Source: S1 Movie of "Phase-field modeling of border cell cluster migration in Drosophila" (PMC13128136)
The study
The authors build a mathematical (phase-field) model of how the border cell cluster, a group of 6–8 epithelial cells, moves among the large nurse cells of the Drosophila egg chamber, and test chemical and contact-based forces in it. They also film real egg chambers to compare with the simulations.

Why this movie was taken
It is the live reference for a normal genotype. A stage 9 egg chamber is cultured ex vivo and imaged by time-lapse. Genotype: slbo-Lifeact-GFP; matα-Gal4 / UAS-Myr-tdTomato. Only GFP (green, an actin marker driven by slbo) is shown; the tdTomato membrane label is not, so the nurse cells are dark. The border cell cluster is the compact green group; green signal also outlines the oocyte, the large compartment on the right. Anterior is left, posterior right, dorsal up. Single panel. Clock in hours:min, 00:00 to 02:20; 29 frames, so about 5 min apart if evenly spaced. Scale bar 50 µm.

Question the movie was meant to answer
In a normal egg chamber, how do the position, direction of movement, speed and shape of the border cell cluster change over time, if at all?

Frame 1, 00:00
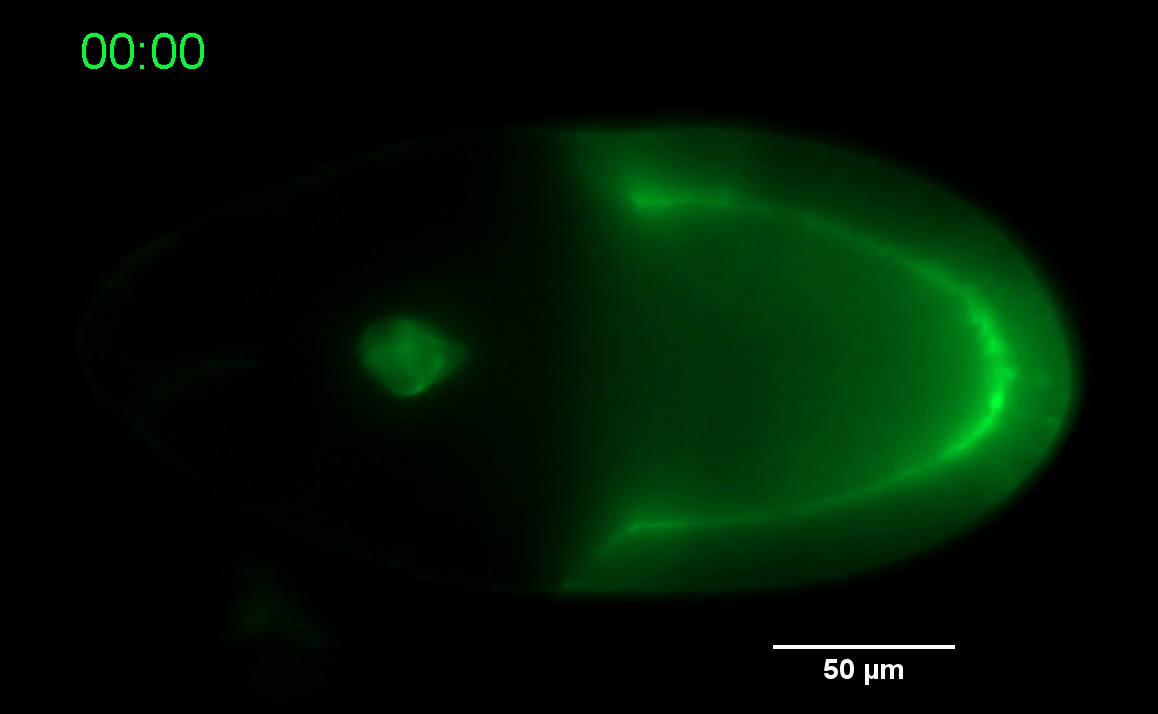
The border cell cluster is already well into its journey from the anterior tip of the egg chamber to the oocyte. Its 6–8 cells arise from the anterior follicular epithelium, where a non-motile polar cell pair signals to its neighbours through JAK/STAT. In other work, that signal is needed for motility, while its target slbo is needed for the invasive protrusions that let the cells detach [PMC9519887]. The cells then squeeze between nurse cells, gripping them through E-cadherin, while oocyte-derived ligands for the receptors PVR and EGFR bias Rac-driven actin protrusion toward the posterior. Junctions where several nurse cells meet steer them along a central path [PMC10335704]. On arrival, the cluster helps form the micropyle, the sperm entry channel.

Here the cluster lies near the midline, about 90 µm from the anterior tip and roughly two-thirds of the way to the oocyte, with about 30–40 µm of unlabelled nurse cell territory still ahead. It is compact, about 30 µm long and 23 µm deep, and tapers toward the oocyte, which fits a lead cell extending a short protrusion. Lifeact marks F-actin strongly along part of its outer rim, probably cortical actin. Columnar follicle cells over the oocyte also express the reporter, with actin concentrated where their apical faces meet it.

One frame gives no velocity; the movie will test whether the cluster advances steadily, slows, turns or changes shape as it nears the oocyte.

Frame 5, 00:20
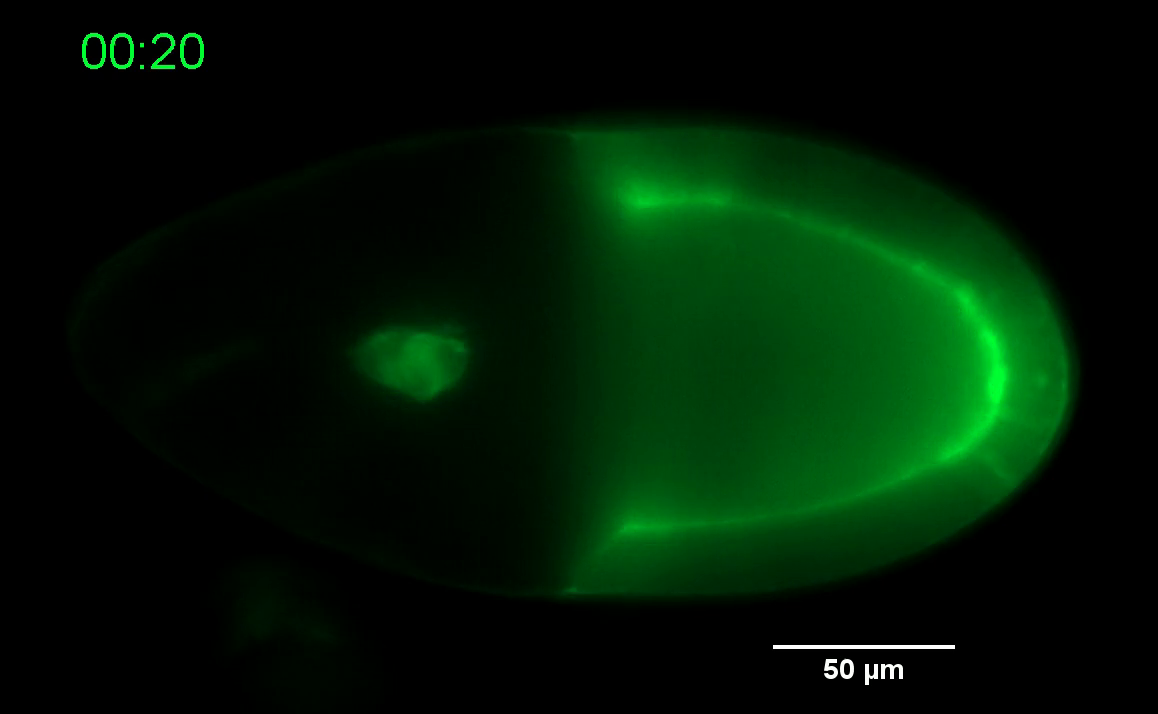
The border cell cluster is reshaping itself far more than it is advancing. Its centre moves only about 2–4 µm toward the oocyte in 20 min, roughly 0.1–0.2 µm/min and close to the uncertainty left by slight drift of the whole egg chamber.

The tapered front retracts by about 00:10, leaving the cluster rounder and blunt. By 00:20 it has lengthened to about 32 µm along the anterior–posterior axis, with a broader, angular front and a narrow rear extending back between the nurse cells. Lifeact signal shifts from the ventral rim to patches through the body and front, so actin is probably being redistributed as cells change position or trade the lead. In other work, clusters at this stage often tumble and swap leaders while guidance signals select a new front; individual cells cannot be followed here. A pause while squeezing between nurse cells would look similar.

The follicle cells keep their actin concentrated along the oocyte, with no clear change in arrangement.

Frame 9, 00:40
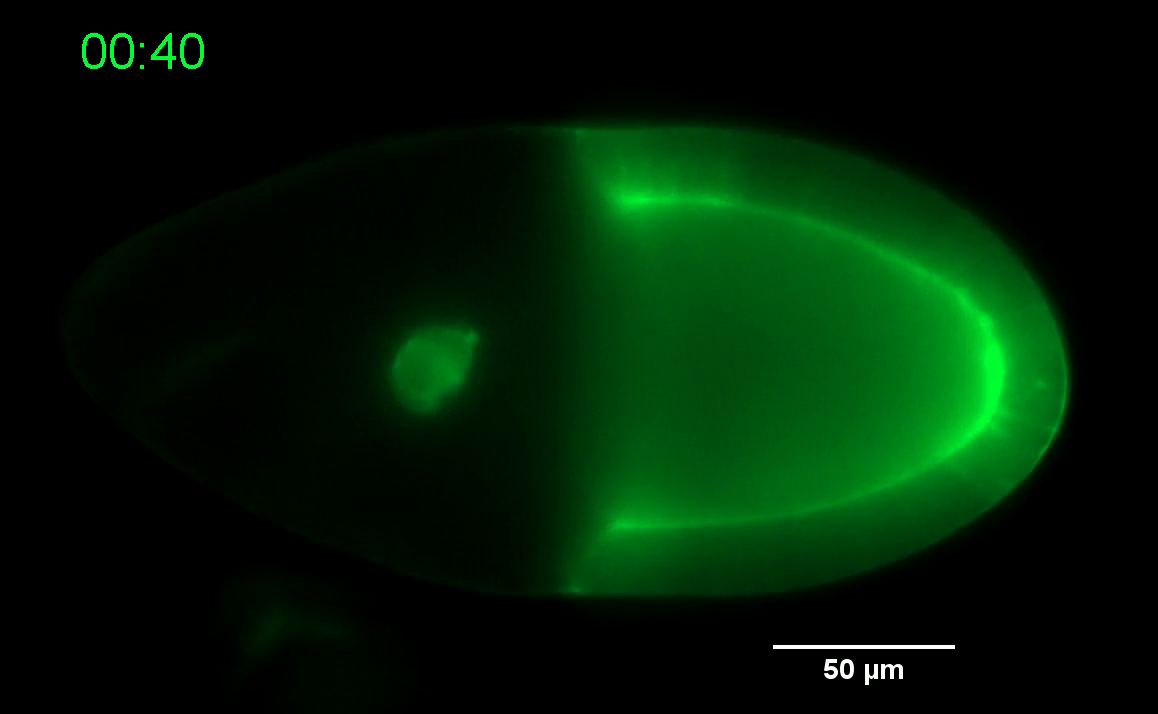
The border cell cluster pulls in its trailing end and then puts out a new protrusion toward the oocyte, so its advance comes in a burst. Until about 00:30 the front stalls or draws back slightly while the rear barely moves. The rear then comes in by about 4 µm while the front hardly changes, leaving the cluster as deep as it is long at 00:35. In the next 5 min the whole cluster jumps forward about 4 µm (0.8 µm/min), the fastest step yet. Over the interval the cluster shortens from about 32 to 25 µm and deepens dorsoventrally by about 5 µm. Allowing for slight drift of the egg chamber, its centre gains roughly 6–7 µm over 20 min (about 0.3 µm/min), faster than before.

The rear probably shortens by myosin II contraction and release of E-cadherin grip on nurse cells, as other work suggests; neither is labelled here. By 00:40 a short, Lifeact-rich tip projects from the dorsal side of the front, fitting a new lead cell with Rac-driven actin assembly. Rotation of the cluster could also bring an existing protrusion into view. The tip points posteriorly and dorsally, but the cluster's centre has not turned dorsally.

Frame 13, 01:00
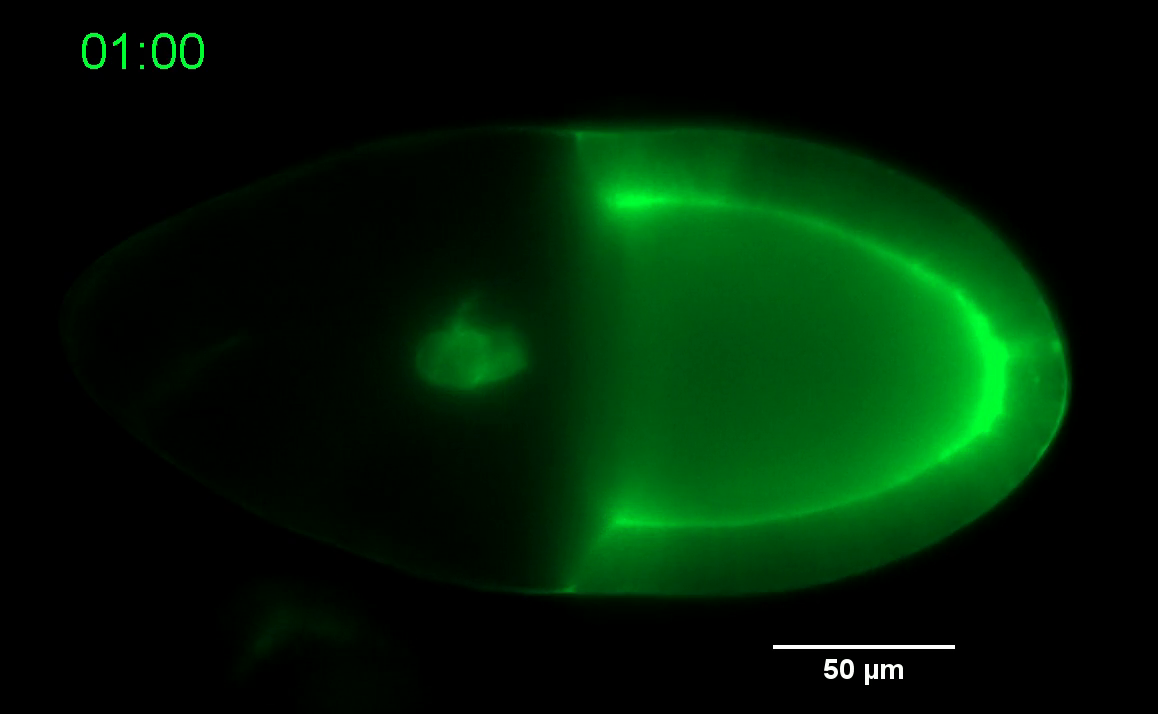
The border cell cluster completes a clear reach-and-pull step and covers more ground than in either earlier 20 min. From 00:40 to 00:50 the front extends about 12 µm toward the oocyte while the rear stays put, stretching the cluster from about 25 to 37 µm and drawing the front into a point. The front then nearly stalls, and the rear follows by about 7 µm, mostly after 00:55. The centre gains about 10 µm (roughly 0.5 µm/min), with little egg chamber drift. Probably the lead protrusion grips nurse cells through E-cadherin, then actomyosin contraction pulls the rest forward.

The 00:40 tip does not simply become this leading point. At 00:45 its region carries a blunt dorsal corner and, just below, a hooked process that reaches posteriorly and becomes the front. The dorsal corner stays within about 4 µm along the anterior–posterior axis while the front passes it, and it sharpens into a spur by 00:50 and a thin Lifeact-positive process from 00:55, about 9 µm long by 01:00. The tip may therefore have left a dorsal branch behind, although separate protrusions from the same region would look alike. The process may be probing a nurse cell junction or competing for the lead; a stretched attachment is also possible. By 01:00 the front is blunt. The centre rises only 3–4 µm, too little to call a dorsal turn.

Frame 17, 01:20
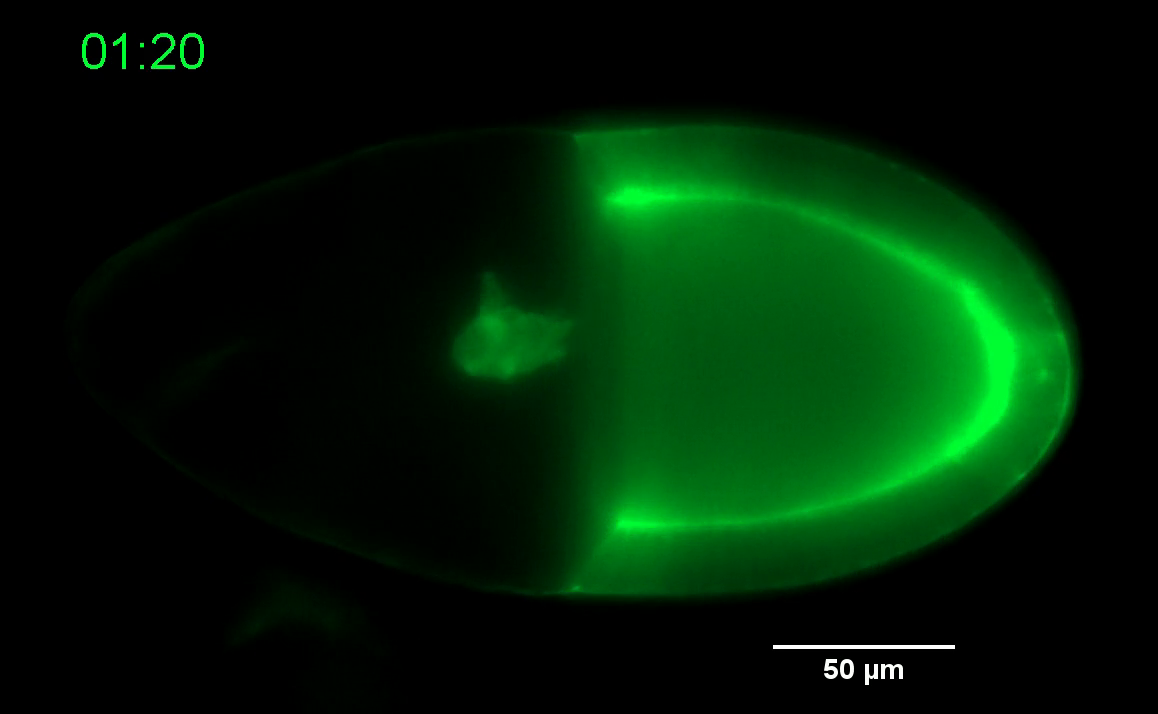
The border cell cluster keeps up its pace, and front and rear now travel nearly together instead of in separate reach-and-pull phases. Both gain about 10–12 µm in 20 min, of which about 2 µm is egg chamber drift, so the net rate is 0.4–0.5 µm/min, slowing around 01:10. By 01:15 the front shows a sharp posterior protrusion that then broadens, so a lead cell is probably driving Rac-dependent actin assembly while actomyosin pulls in the rear. The cluster is out of focus at 01:05–01:10, so when this protrusion formed is not clear.

The dorsal process persists and its base widens. Its base rides forward about 8–10 µm with the cluster, but its tip shifts only about 3 µm posteriorly, little more than the drift, while rising about 4–5 µm. The tip is therefore probably held in a nurse cell junction, perhaps through E-cadherin, rather than leading; repeated extension into the same cleft could look similar.

The centre rises another 3–4 µm, so a slight dorsal slant is emerging. The front is now probably within 10 µm of the oocyte's blurred border, but contact is not clear.

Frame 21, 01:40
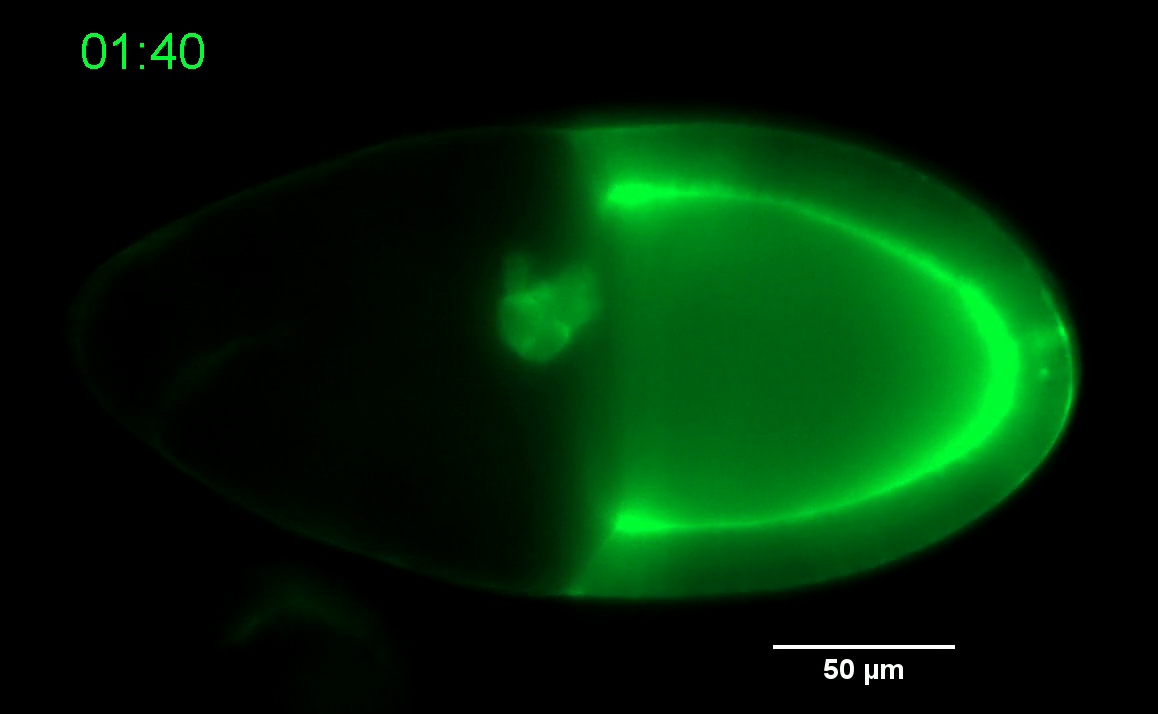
The border cell cluster reaches the oocyte's blurred anterior border and turns clearly dorsally while still advancing. Its centre gains about 9 µm posteriorly and rises about 8 µm, twice the rise of either previous interval, with under 1 µm of egg chamber drift. Its path is thus about 12 µm long (0.6 µm/min), the fastest of the movie so far, and the rise is steady rather than confined to the end. The front advances only 6–7 µm while the rear follows by about 12 µm, mostly after 01:25, so the cluster shortens from about 33 to 28 µm. Rear contraction is probably packing cells behind a front slowed by the oocyte; contact is likely but not resolved.

The pointed front becomes a broad lobe that swings dorsally after 01:30, adding to the centre's rise; the ventral edge also lifts about 5 µm, so the body itself is moving. In other work, EGFR ligands, including Gurken from near the oocyte nucleus, guide this dorsal turn. Neither is labelled here, and nurse cell junctions could also steer the cluster.

The thin dorsal process has become a blunt lobe whose tip moves about 7 µm posteriorly with the cluster, so the firm anchorage proposed at 01:20 now looks temporary at best.

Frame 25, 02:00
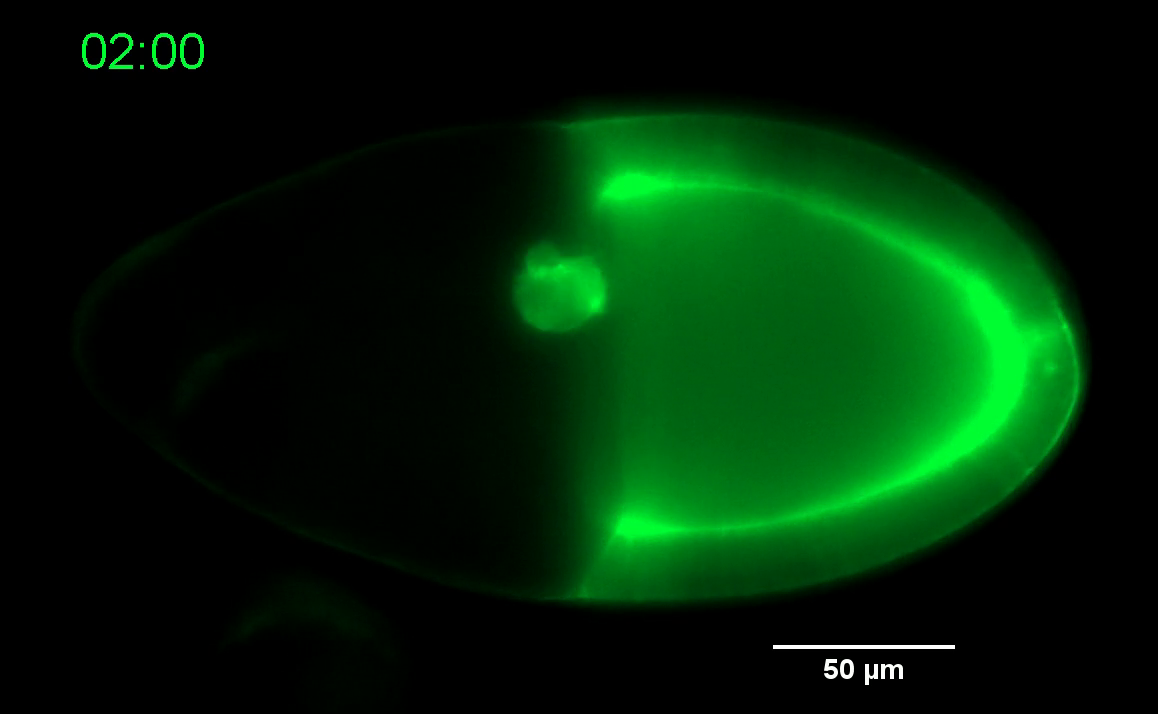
The border cell cluster has all but stopped moving posteriorly, and its remaining movement is now mainly dorsal along the oocyte's anterior border. Allowing for slight egg chamber drift, its centre gains only about 3 µm posteriorly but 5–6 µm dorsally (about 0.3 µm/min), which strengthens the dorsal-turn reading. The posterior gain ends by 01:55. The oocyte is probably blocking forward travel while dorsal EGFR ligands, nurse cell geometry or both steer the cluster.

The cluster also compacts: its tilted long axis shortens from about 31 to 27 µm and its projected area falls by about a tenth. A pointed rear tip at 01:45 retracts by 01:50, bringing the rear forward about 3–4 µm, and the ventral side is drawn up about 8 µm, twice as far as the dorsal edge moves. The notch between the dorsal and front lobes largely fills. By 02:00 the body is nearly round, with the old dorsal process reduced to a small bud, perhaps one incompletely tucked-in cell.

A short front tip at 01:55 flattens, leaving Lifeact concentrated facing the oocyte, where it rises to about one and a half times the rear signal. This may be F-actin at a forming contact, or a failed protrusion.

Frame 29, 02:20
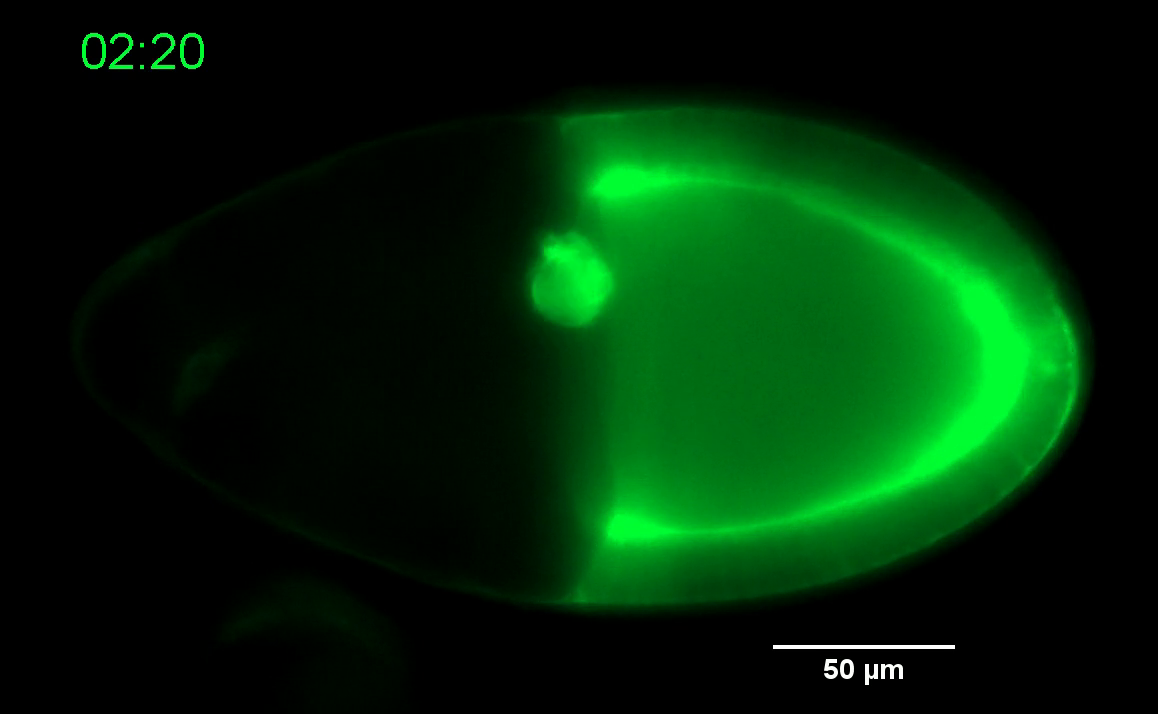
The border cell cluster settles against the oocyte's anterior border, probing dorsally but barely travelling. Its centre gains about 3 µm posteriorly and 3 µm dorsally (about 0.2 µm/min). The border itself shifts about 2 µm anteriorly while the egg chamber outline barely moves, so probable oocyte growth also closes the gap.

The dorsal bud re-extends by about 6–7 µm until 02:10, fraying into fine Lifeact-positive projections, then shortens into a bright dorsal cap. It is therefore better read as an active protrusive site than, as suggested at 02:00, a cell being tucked in. Dorsal cues may sustain it, but the cluster does not follow it far. The rear comes in about 4 µm, mostly after 02:10, shortening the cluster from about 25 to 22 µm, probably by actomyosin contraction.

Lifeact on the oocyte-facing side strengthens until about 02:10, when it is nearly twice the rear signal even after allowing for oocyte haze. It then holds while the middle, rear and dorsal cap brighten, so the front bias eases. A patch lasting at least 20 min without a protrusion favours a forming contact over a failed protrusion, although contact itself is not resolved.

Overall, the cluster stalls, advances in bursts, runs at about 0.5 µm/min while veering increasingly dorsally, then slows and rounds up.

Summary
Border cells are epithelial cells that migrate together between nurse cells. From other work, guidance receptors bias Rac-driven actin protrusion, E-cadherin provides grip, and myosin II retracts the rear; this movie shows only Lifeact-labelled actin and cluster shape. The cluster starts about two-thirds of the way to the oocyte, compact and tapered (00:00). It mostly reshapes until about 00:30, then pulls in its rear, jumps forward and extends a tip (00:40). From 00:40 to 01:00 its front reaches forward before its rear follows. It then runs at about 0.5 µm/min until 01:40, carrying a dorsal process clear from 00:55 and veering dorsally as it nears the oocyte. At the oocyte's anterior border, posterior travel nearly stops and the cluster shifts mainly dorsally until about 02:00. By 02:20 it is nearly round, with Lifeact concentrated dorsally and facing the oocyte. Probably the oocyte blocks the front while the rear catches up, and dorsal EGFR ligands or nurse cell geometry steer the turn.

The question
Allowing for drift, the cluster's centre moves about 42 µm posteriorly and 20 µm dorsally in 140 min. Speed rises from about 0.2 µm/min (00:00–00:20) to 0.3, then 0.4–0.6 µm/min (00:40–01:40, fastest in the last 20 min), and falls to 0.3 and then 0.2 µm/min. Direction is mainly posterior until about 01:20. The dorsal movement is largest from 01:20 to 01:40 (about 8 µm, nearly equal to the posterior gain), and direction is most dorsal from 01:40 to 02:00. Length varies between about 24 and 37 µm (longest at 00:50) and ends near 22 µm as the cluster rounds up. The movie answers position, direction, speed and projected shape clearly for this egg chamber, but only partly for normal migration generally: it is one sample, misses detachment and most of the early path, and cannot show depth, rotation or definite oocyte contact.

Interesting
1. The dorsal process is clear by 00:55, before the clear dorsal turn, and may descend from a dorsal corner seen at 00:45. Its tip stays nearly in place until 01:20 while the cluster moves past, and a protrusion there re-extends around 02:10. Border cells may sense dorsal cues before arrival, or be probing a nurse cell cleft. Confidence is low to moderate. Tests: blocking EGFR signalling, and 3D imaging with nurse cell membranes visible.

2. The cluster nearly stalls about two-thirds of the way along, then runs fastest near the oocyte, although other work describes the second half of migration as slower, with clusters rotating in place [PMC10335704]. A narrow nurse cell passage, a rotating phase or a change of leader could cause the stall. Confidence is high for the pattern, low for the cause. Tests: mapping nurse cell junctions, a Rac sensor and single-cell labels across many egg chambers.

3. The follicle cells' apical actin band thickens, and its anterior end shifts anteriorly by about 10 µm dorsally and 6 µm ventrally by 02:20, while the outer edge of the columnar epithelium moves little. Rising slbo-driven reporter expression, actin assembly and oocyte growth could contribute. The shift is also about the size of the 10 µm apical lengthening that begins centripetal migration [PMC10112906], though cell outlines are not visible. Confidence is moderate for the shift and low for brightening, because the band saturates early and focus and haze widen it. Tests: a slbo-driven non-actin reporter, a follicle cell membrane label and oocyte volume measurements.

